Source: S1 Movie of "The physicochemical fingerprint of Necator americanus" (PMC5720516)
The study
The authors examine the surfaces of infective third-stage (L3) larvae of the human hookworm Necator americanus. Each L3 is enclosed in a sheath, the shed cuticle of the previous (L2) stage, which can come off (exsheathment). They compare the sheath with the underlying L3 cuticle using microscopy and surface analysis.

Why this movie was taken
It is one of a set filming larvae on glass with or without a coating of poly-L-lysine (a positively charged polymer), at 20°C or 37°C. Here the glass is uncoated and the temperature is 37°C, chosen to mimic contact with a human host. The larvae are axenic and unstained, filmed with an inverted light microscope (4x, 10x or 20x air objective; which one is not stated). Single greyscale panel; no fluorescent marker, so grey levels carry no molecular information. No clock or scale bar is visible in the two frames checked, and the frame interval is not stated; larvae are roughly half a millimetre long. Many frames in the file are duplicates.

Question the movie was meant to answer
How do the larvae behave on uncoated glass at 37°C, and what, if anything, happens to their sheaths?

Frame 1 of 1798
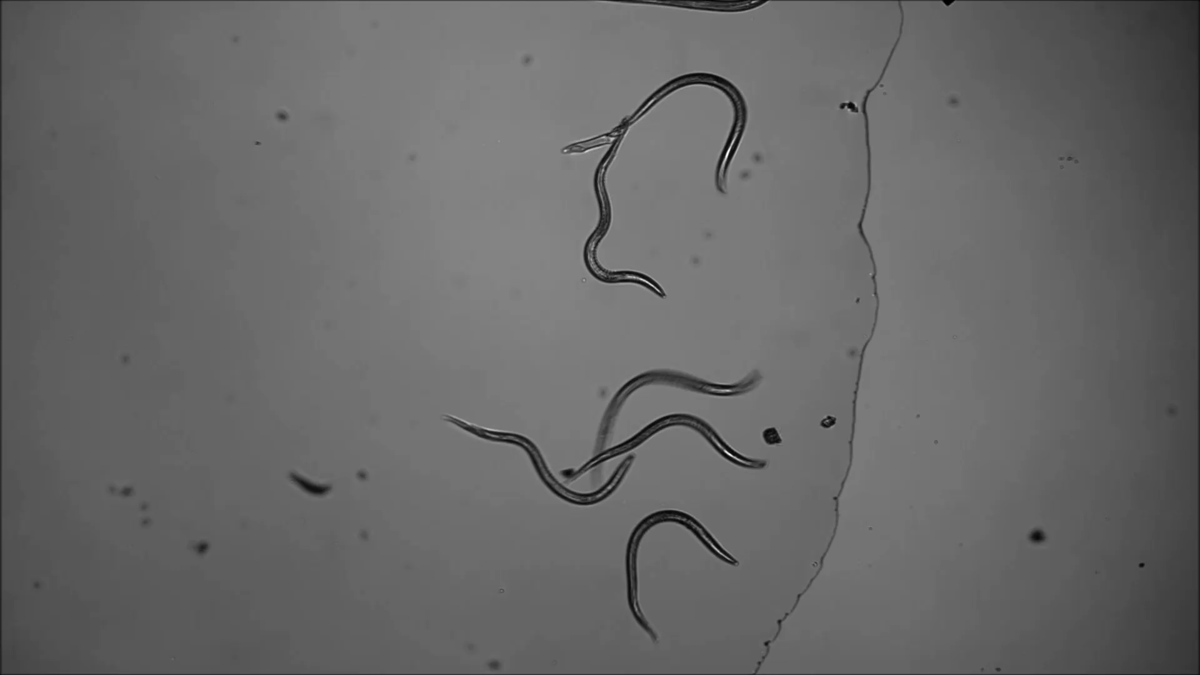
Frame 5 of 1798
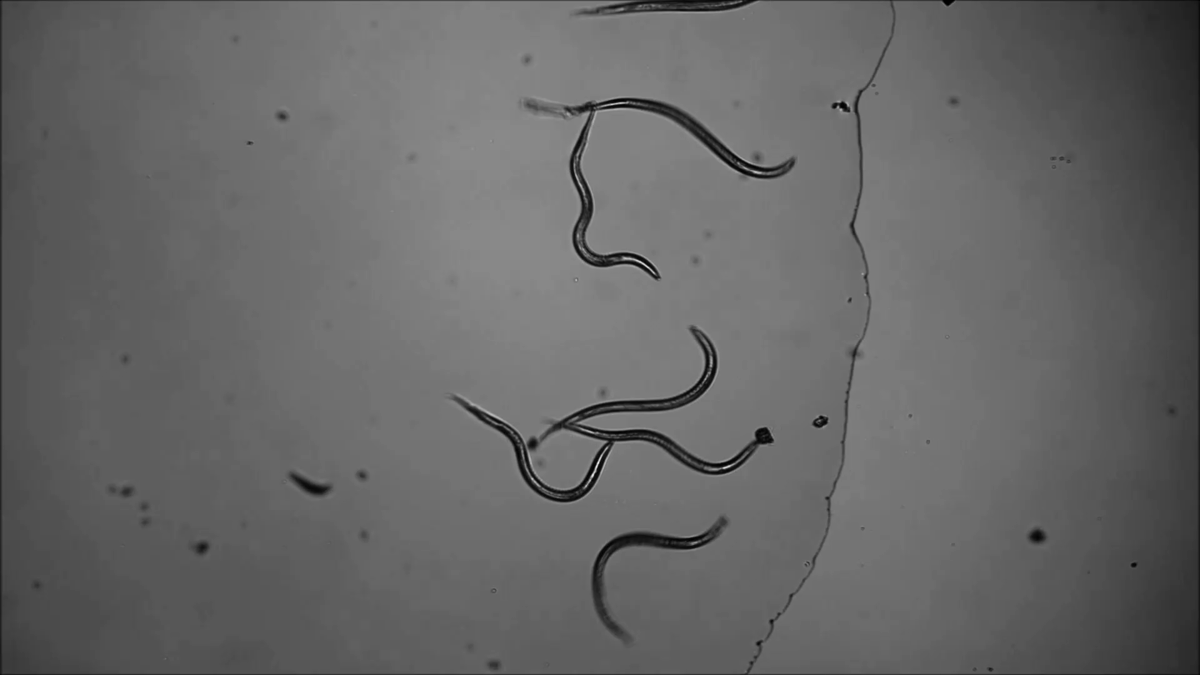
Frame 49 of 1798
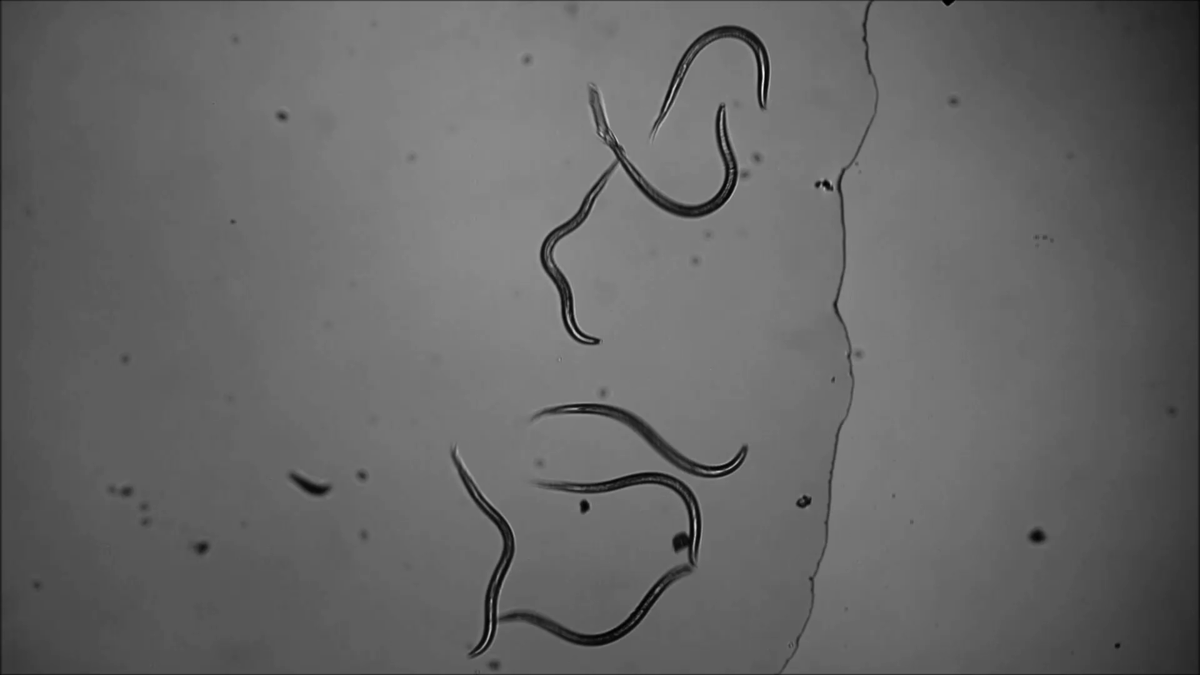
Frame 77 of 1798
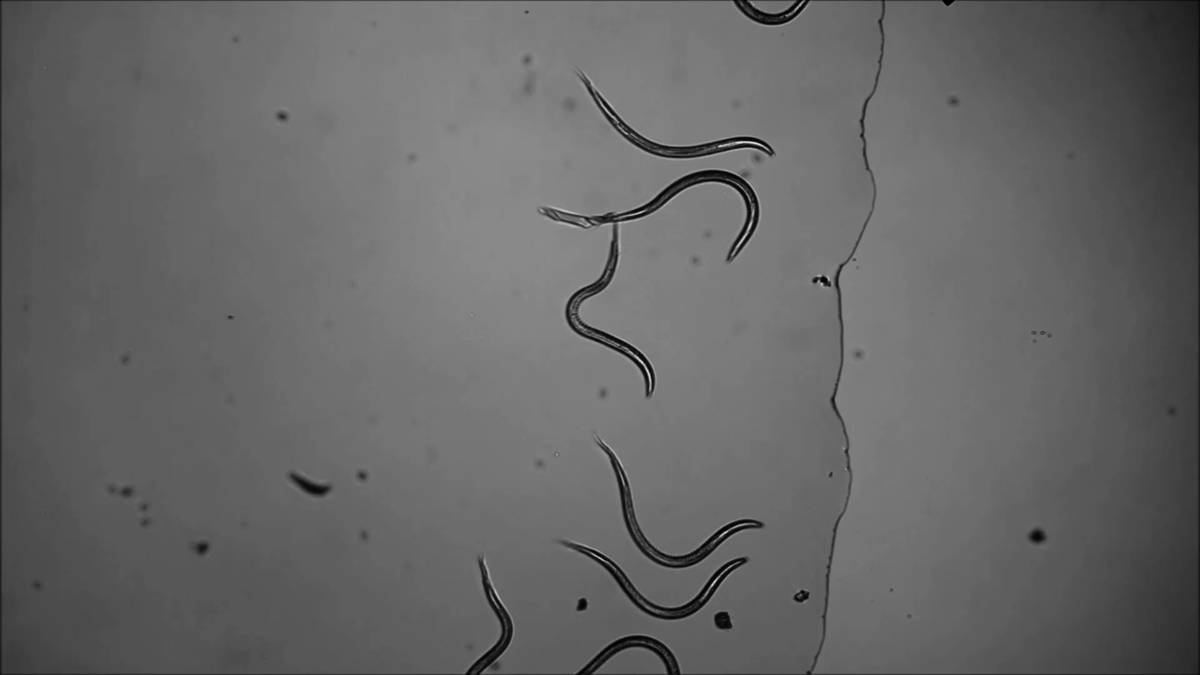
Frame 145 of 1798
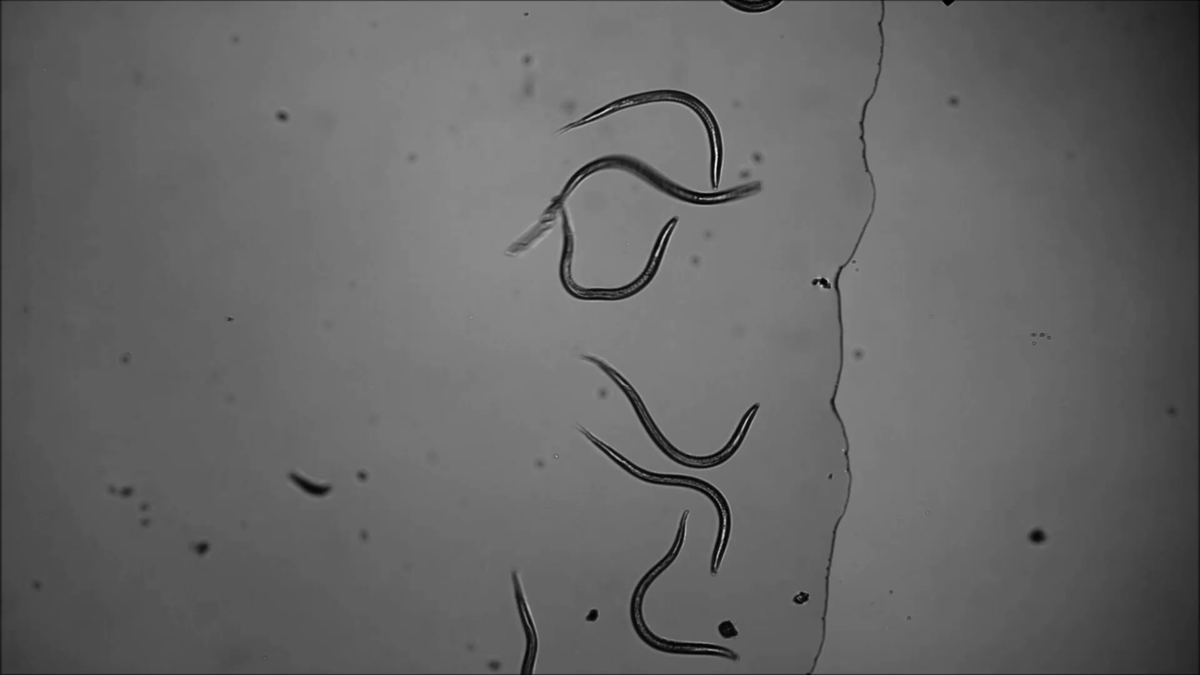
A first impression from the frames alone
Two larvae share a tail tether at a piece of loose sheath that survives vigorous bending by both. Seen: both tapered tails meet at the crumpled base of a pale, empty, blunt-ended tube in frames 1, 103, 257, 668 and 781. The tube swivels like a hinged sleeve but does not clearly lengthen, tear or detach, while a third larva crosses the junction and leaves freely. Known: a larva usually exits its sheath head first, so a sheath trailing from its own tail should end in a drawn-out point. Inference: the blunt free end suggests the front sleeve of a cast sheath whose crumpled remainder traps both tails. A torn or partly everted sheath from one larva, stalled at the tail, also remains possible. On bare glass, a loose sheath could bind neighbours instead of staying behind.

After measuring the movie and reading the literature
Two hookworm larvae joined at a loose sheath
In one pair in one movie on bare glass, where the authors say hookworm larvae do not shed their sheaths, two vigorously moving larvae stay joined by their tails at what looks like a crumpled, loose piece of sheath for as long as the join can be seen.

Not shown: which larva shed the sheath, how the pair formed, how strongly it is held, or whether bare glass matters. The movie starts after the joining, and the needed tests, higher magnification, labelled sheath and counts on both surfaces, cannot be run on it.

Hookworm infective larvae wear a loose sheath, the cuticle of the previous stage. The source paper says that on bare glass at 37°C they swim but do not shed it, with a measured rate of 1.75 ± 3.04% against about 80% on coated glass. The bare-glass movie nevertheless holds 1 pair of larvae joined by their tails at what looks like loose sheath.

The join is real. In all 11 enlarged frames that include it, two tapered tails meet at the crumpled base of a pale, blunt, empty tube. It is present whenever in view, from frame 1 to about 480 and 601 to about 900, through strong bending, while other larvae cross and leave. It then passes out of the picture, so it is not seen at frame 1009.

The tube mostly continues the line of the upper larva's tail (median 159 degrees; 86 degrees to the lower; 65 noisy fits), but it also swings towards the lower larva. It shows no lengthening. Two measurements fail to support a simple story: the two larvae are equally wide, and nearly their whole length lies outside the knot. Neither is shown to lack a sheath or to have its tail deep inside.

Other movies support the sheath reading. In S4 a larva leaves behind the same form of blunt sleeve and crumpled zone. In S5, 1 second larva becomes caught at an opening through which another is leaving; they part after about 450 file frames. This is related, not a repeat: which end was caught is unsettled, and it shows that coated glass allows joining too. S2, S3 and S4 showed none in sampled frames.

My best account is mechanical trapping in the folds of one shed or partly shed sheath, owner unknown. A sheath shed before mounting, or two knotted sheath tails, remains possible.

I found no report of the pair in the text passages, Fig 1, Fig S1 or Fig S3. The nearest paper I opened describes worm-stars, where bacteria stick swimming worms together by their tails. What is new is 1 pair joined at a sheath. It is probably an accident, useful mainly as a caution that the movie cited for no shedding appears to contain a loose sheath.

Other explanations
1. Both tails caught in a sheath cast by a third larva or before mounting. For: ownership unresolved; equal widths. Against: tube mostly continues A's tail, though it also swings towards B. About 25%.

2. The larvae's own sheath tails are knotted, with an incidental sheath fragment. For: free larvae end in fine clear points; bodies have near full length outside the knot. Against: tube base and both tails stay together throughout. About 15%.

3. Adhesion by bacteria or debris. For: tail joining in liquid is known. Against: larvae described as axenic; only 1 pair; sheath visible at the join. Under 5%; no bacterial test possible.

4. Chance overlap or artefact. Against: other crossings clear, this one persists for hundreds of frames. Under 2%.

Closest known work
Nearest opened: PMC3898767. Swimming Caenorhabditis stick by their tails in bacterial worm-stars. Same: tail-to-tail joining in liquid, hard to escape. Differs: bacteria, dozens of worms, no shed sheath.

Also opened: PMC5720516, same larvae, no joined pair described; PMC10676818, Necator moults out of its sheath during skin entry, no entanglement in the passages read; PMC9264692, none in the passages read.

Not opened, leads from abstracts only: PMC8313830 (Haemonchus moulting); PMC3000325 (clumping juveniles).

What is left as new: 1 pair joined at a loose sheath. The search covered openly licensed titles and abstracts only, so older parasitology could contain it.

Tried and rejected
- Strict skeleton filter: 9 Y shapes. Slower version: no output. Leaner version: 65 fits, most candidates rejected for loops or neighbours.
- The claim of a freely swivelling hinge, and my own earlier claim of a tube fixed to A, are both too strong: it mostly lines up with A but swings towards B.
- My earlier wording that sharing a sheath opening is repeatable, 'once on each surface', is withdrawn: the S5 event may not involve the second larva's tail.
- Duration: Fig S3 time stamps suggest about 30 file frames per second, hence roughly 30 s if S1 plays at the same rate. Inference only.

